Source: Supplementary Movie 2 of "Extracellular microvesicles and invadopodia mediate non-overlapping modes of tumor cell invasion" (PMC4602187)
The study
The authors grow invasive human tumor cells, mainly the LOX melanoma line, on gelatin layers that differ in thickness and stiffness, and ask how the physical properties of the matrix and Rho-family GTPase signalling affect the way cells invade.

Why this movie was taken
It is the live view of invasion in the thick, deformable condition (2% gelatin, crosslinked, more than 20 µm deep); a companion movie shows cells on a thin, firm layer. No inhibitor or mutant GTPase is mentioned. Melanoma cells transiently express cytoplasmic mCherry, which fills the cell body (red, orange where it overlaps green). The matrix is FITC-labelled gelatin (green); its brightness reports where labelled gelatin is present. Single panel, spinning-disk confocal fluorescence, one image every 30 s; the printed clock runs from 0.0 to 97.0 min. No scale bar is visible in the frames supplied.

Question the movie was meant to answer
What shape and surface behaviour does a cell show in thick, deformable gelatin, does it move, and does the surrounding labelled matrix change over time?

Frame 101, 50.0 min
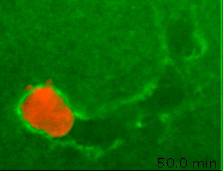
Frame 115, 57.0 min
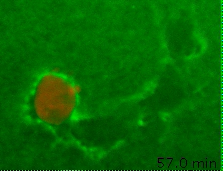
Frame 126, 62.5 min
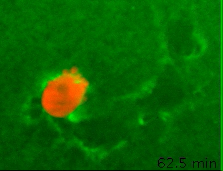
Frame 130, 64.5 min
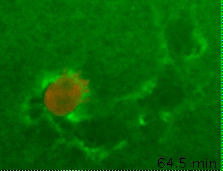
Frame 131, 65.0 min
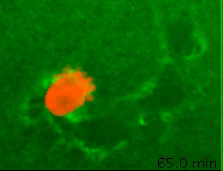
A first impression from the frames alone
The abandoned shell keeps a scalloped edge that may be a cast of earlier blebs. Seen: as the cell withdraws, the shell on this side is left as bright clumps alternating with small dim notches of about bleb size (55–65 min). The scalloped border is still visible when the pocket is empty (72.5–91 min). Blebs and small lobes had occupied this front at 43–50 min. Inference: blebs that live about a minute could leave imprints lasting tens of minutes, so repeated blebbing would perforate or plastically mould the gelatin before the body enters. The notches could instead be local proteolysis or cracks in the gelatin. The notes mention moulding in passing but do not follow its persistence.

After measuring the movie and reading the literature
Retreating tumour cell leaves a scalloped gel wall
In one melanoma cell, a smooth gelatin wall became scalloped as the cell backed out of its pocket and stayed so for the rest of the movie; the notches are not direct moulds of earlier blebs, and their cause was not tested.

The cause is untested: there is no adhesion marker, bead, z-stack or inhibitor, and only one reversal of one cell can be followed to the end. What follows concerns that one event.

A blebbing melanoma cell tunnels through soft labelled gelatin, presses the front wall into a bright shell at about 50 min, then backs out. The abandoned wall is scalloped. Two dim notches, 131 pixels together, separated by a brighter septum, last from about frame 120 to the final frame. They hold no cell signal and were not in the gel beforehand. The shell was smooth at frames 98-101 and opened only as the cell withdrew.

The literal cast fails. All 131 notch pixels lay inside the smooth body in 6 of 6 sampled frames between 96 and 104, blebs covered at most 2% in 16 of 16 sampled frames, and overlap with bleb outlines is no better than with rotated ones.

In 6 of 6 row bands the wall moved inward by about 6-8 pixels, then outward by about 30-78% of that. I first read this as tethering. The data allow less: at frame 96 the wall already stood near its later innermost position, which it passes in only 4 of 6 bands and by at most 2.6 pixels, so elastic recovery explains most of the inward move. The outward return suggests release from a pull, but one of two tracked clumps barely shows it. A second reversal shows inward movement in 4 of 5 columns, mostly in its last two frames, and ends too soon.

A softer bleb hypothesis survives weakly: blebs leave weak spots that reopen later. Following the moving shell, 3 of 5 bleb clusters map consistently to dim wall, one depends on settings and one shows no deficit; site-level p is 0.009-0.04 at frames 112-124 but 0.06-0.10 at frame 130. Optical flow places 0 of 30 bleb centroids in the deep notches. These tests were chosen after looking. Other walls are nearly as clumpy, and proteolysis may contribute.

Fig 2b shows this pocket; the passages read call the trails degradation and do not discuss notches or recoil. Figs 3-7, on other manipulations, were not opened. Lasting densification after protrusions retract is published for breast cancer cells in plastic hydrogels (PMC6175826). What is left is a modest new instance: one smooth shell becoming scalloped on withdrawal. Bead-labelled gel, 3D imaging, and integrin or MMP block would separate the causes.

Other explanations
A. Literal cast of blebs in place: about 5%. Blebs cover 0-2% of the notch pixels in all 16 sampled frames (84-118); lab-frame overlap no better than rotated masks (ranks 0.41, 0.33).
B. Weak spots left by blebs that close under the body and reopen: about 20% as a real contributor. For: following the shell by angle, 21 detections in 5 clusters map to dimmer wall; 3 of 5 clusters (167, with one detection only, 181 and 205 degrees) are dim in every window and time listed, 1 of 5 (227) is dim but window-dependent, 1 of 5 (145) shows no deficit. Site-level p: 0.018-0.057 at frame 106, 0.009-0.04 at frames 112-124, 0.06-0.10 at frame 130; rigid-shift null 0.03-0.14. Against: tests chosen after looking, about 5 sites in one cell, not significant by frame 130 when the deep notches are clear, and 0 of 30 bleb centroids carried by optical flow land in the two deep notches (flow is unreliable beneath moving blebs).
C. Local proteolysis: about 15%; empty spaces keep dimming from frame 130 to 195 and the paper calls the trails degradation; needs an inhibitor, not available.
D. Uneven or cracked gel irrespective of blebs: about 15%. Three of the four other wall stretches measured have similar peak-to-peak roughness (CV 0.085, 0.098, 0.093) and the fourth 0.084, against 0.100 for the blebbed front, so clumpiness is not specific to a blebbed front.
E. Focus or display artefact: about 5%; far texture correlates at 0.92 or more.
B, C and D may act together with the main explanation.

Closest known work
Nearest: PMC6175826 (opened by keyword). Breast cancer cells in plastic fluorescent-alginate hydrogels: matrix densifies around protrusions, "densification persists after protrusions retract", and channels last. Same: protrusions and cells leave lasting marks and dense walls. Left as new: a smooth shell that becomes scalloped only as a blebbing cell body withdraws, in 1 cell in gelatin.
PMC6414652 (opened by keyword): cells stretch fibre matrix, adhesion failure gives recoil; mesenchymal cells, no cavity wall.
PMC3782453 (opened by keyword): rounded macrophages expand matrix with blebs and reverse in tunnels; no wall imprint in passages read.
PMC3316584 (opened by keyword): tumour cells contract collagen; no cavity wall or blebs in passages read.

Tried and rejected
Lab-frame bleb/notch overlap: no better than rotation. Optical flow of bleb centroids to frame 136: 0 of 30 in the deep notches. Residual cell or vesicles in the notches: no red. Pre-existing notches: no. Refocus or whole-field drift: not supported, though two gel regions shift locally by 2 and about 5 px. Scallops unique to the blebbed front: no. A firm tether claim: weakened, because the inward move mostly regains the frame-96 wall position. The recalled "mechanical worrying" work was not returned by searches, so it was not compared.

